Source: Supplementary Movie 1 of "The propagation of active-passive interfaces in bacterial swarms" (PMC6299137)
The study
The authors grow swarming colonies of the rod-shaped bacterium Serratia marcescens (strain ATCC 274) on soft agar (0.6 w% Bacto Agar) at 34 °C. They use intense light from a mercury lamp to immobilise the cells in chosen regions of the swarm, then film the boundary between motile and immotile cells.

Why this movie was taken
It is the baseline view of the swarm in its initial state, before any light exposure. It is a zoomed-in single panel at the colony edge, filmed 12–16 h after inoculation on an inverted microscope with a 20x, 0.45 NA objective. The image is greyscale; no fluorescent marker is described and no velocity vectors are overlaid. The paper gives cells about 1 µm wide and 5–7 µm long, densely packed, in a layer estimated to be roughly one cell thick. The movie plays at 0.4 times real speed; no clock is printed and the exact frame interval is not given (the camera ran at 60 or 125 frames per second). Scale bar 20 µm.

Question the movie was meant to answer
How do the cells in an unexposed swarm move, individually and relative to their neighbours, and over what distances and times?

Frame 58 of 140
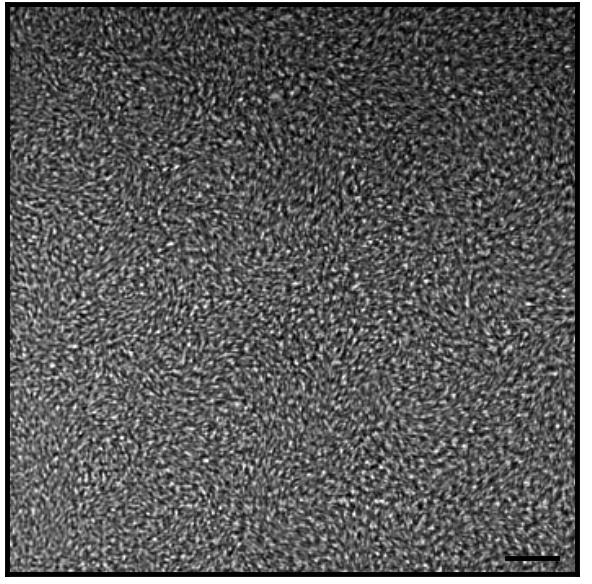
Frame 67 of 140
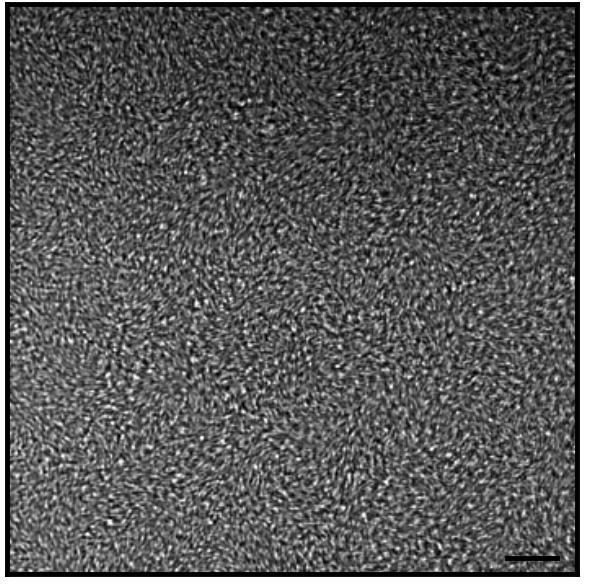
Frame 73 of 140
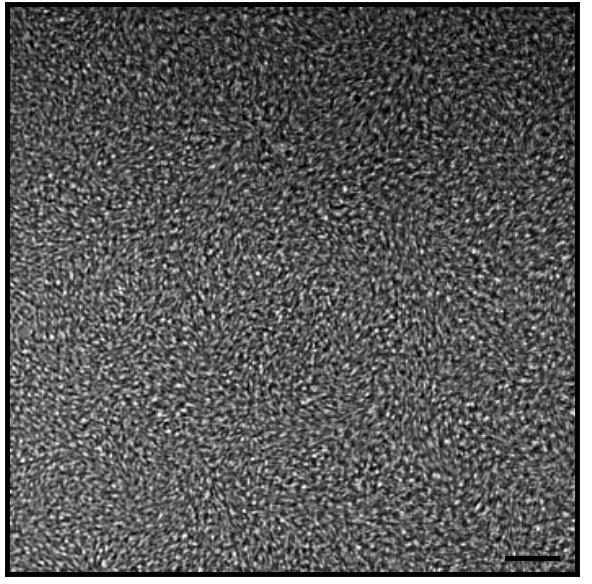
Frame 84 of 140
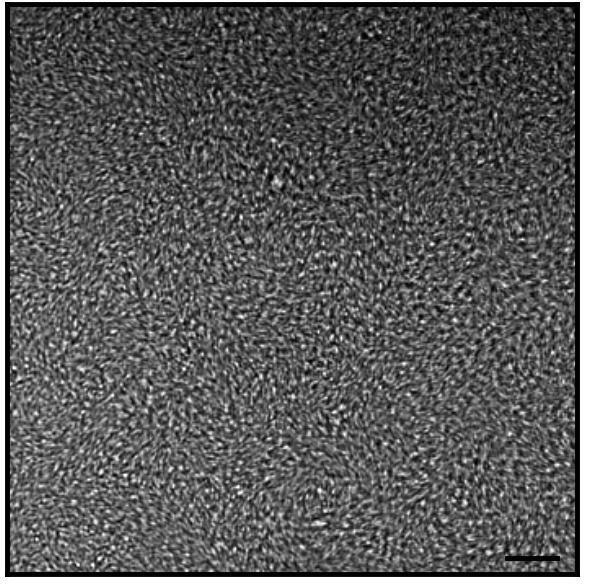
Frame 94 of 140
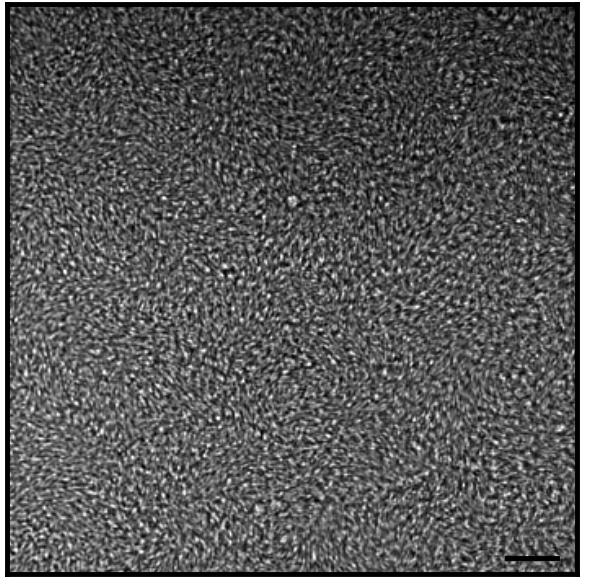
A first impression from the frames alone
The column aligns too quickly for its measured stretch alone, then fans out as the stretch reverses. Notes 7-8 report lengthwise stretching by frame 68, rods aligned by 70-73, curved and fanned groups by 77, and compression by 80. The quoted end speeds (up to 1.5 and 2 µm per frame in opposite directions over about 60-80 µm) give an extension rate near 0.05 per frame. For a thin rod in planar extension that turns the axis by at most about 0.25 rad (roughly 15 degrees) in five frames, which seems too little to build a long column from mixed orientations. Either the stretch is concentrated locally, the rods were already partly aligned, or collisions among neighbours amplify a weak flow cue. The order of events (stretch, align, bend, break) also resembles the bending instability expected of pusher-like rods. It is a single event, and the rate is my estimate from peak speeds.

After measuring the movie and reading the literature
Measured stretching is enough to align swarm cells
In one swarm movie, a loosely aligned column of cells formed after at least fifteen frames of stretching rather than five, and simulated passive rods turned only by the measured flow, plus random jitter, align about as much and with a similar short delay.

A first reader saw a column of cells align within about five frames while being stretched, judged the stretch too weak, and suggested amplification by collisions and a final bending instability. I measured cell flow by image correlation and rod order by texture direction.

What is seen: one column, in one movie. Its order peaks at frames 71-72, first and second of 140 for that box, just after stretching peaks at frame 70. It is not unique: 26 of 140 frames hold a similar vertical box as strong. The alignment is loose, a true order of about 0.2-0.5. Stretch fades to zero by frame 80, with no clear reversal in the box or its material.

Tests against the claim: the material that made the column had been stretched along its axis in all 15 frames followed back to frame 57. Passive rods turned by that flow from random angles would reach 0.24-0.31 in five frames and 0.36-0.45 in eight. An end-to-end control with simulated rods shows that real cells respond at 25-32% of the jitter-free limit over five frames, and match rods with jitter of about 0.1 rad2 per frame; scrambled rods give nothing. Order follows strain by about three frames, roughly 0.1 s. Strain before was positive in 554 of 606 ordered events, and larger than strain after in 420. The lead repeats in 3 of 3 clips of Movie 4. Simulated rods show a similar lead, so it is expected, not strange.

What speaks against me: the column's order rose from about zero to 0.125 within two frames, a large change even for this noisy measure. With the lowest optical calibration, five frames fall short and eight are needed. In 186 of 606 events strain was not larger before. One jitter value does not fit the longest lags. Strain explains only about a tenth of the variance.

What is untested: cause, since nothing was perturbed; fluid flow, since only cells are seen; small bends. Bend and splay were equal within error, but a control shows an added bend of 0.2 radians would be missed. Some events (70 of 606) do reverse clearly.

The paper gives velocity scales only for this state (Supplementary Fig. 1; Fig. 1). The nearest opened paper, PMC11135144, shows orientation and flow coupled around defects in another swarm.

Verdict: the amplification claim is not supported; ordinary flow alignment with random turning is enough.

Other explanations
1. Collisions amplify a weak cue: 0.07. Against: real response is 25-32% of the jitter-free passive limit over 5 frames (0.156 v 0.49-0.63). For: the fast two-frame rise in this column.
2. Already aligned and merely carried: 0.1 as a contributor. For: followed order is 0.07-0.09 at frames 63-64 and 67. Against: 0.03 and 0.00 at 68-69; both within noise.
3. Bending instability ends the column: 0.1, weakly tested. Bend minus splay is 0.008 (SE 0.022) at +3 and -0.020 (SE 0.024) at +5 over about 606 events. The positive control shows that only an extra bend of about 0.4 rad or more over 40 px would be seen, so a 0.2 rad bend is not excluded. The bend wavelength in this column was not measured.
4. Stretch reverses into compression: later strain was negative in 159 of 606 events and below -0.02 in 70, so it does happen in a minority; not seen in this column's material.
5. Order drives the flow: 0.1 as main cause. Against: order adds 0.02-0.05 to predicting later strain v 0.62 and 0.39 for current strain at +3 and +6. Noisy order would hide an effect.
6. Motion blur or texture artefact: 0.05. Order follows velocity direction weakly (0.13 at lag 0, also peaking early at -2); no repeated or jumped frames.

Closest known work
PMC11135144 (opened at keyword passages): director and velocity measured together in B. subtilis swarms; flow around defects fits a two-dimensional extensile active nematic. Same: coupling of cell orientation and flow in a swarm. Different: averages around defects; no strain-to-order delay or passive-rod comparison in the passages read. Left as new here: only the delay and the fraction of passive alignment in S. marcescens.
PMC11459176 (abstract only): simulated cell monolayers where shear-aligning flow creates nematic order.
PMC5440851 (abstract only): onset of active-nematic turbulence, theory of the invoked instability.
Rod rotation by strain (Jeffery) is established knowledge.

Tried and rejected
Faster-than-flow alignment as a general rule (rejected over five frames). A bend excess (none seen, but small bends not excluded). Full reversal to compression in this column (not seen). Uniqueness of the column (26 of 140 frames hold one as strong). My own first claim that the response is below the passive limit at every horizon: withdrawn at two frames for the lowest calibration. Reading the three-frame lag as novel: withdrawn, passive rods give a similar one. The first reader's 15 degrees in five frames is about right for one rod, but the resulting ensemble order of 0.24-0.31 is near what is seen.

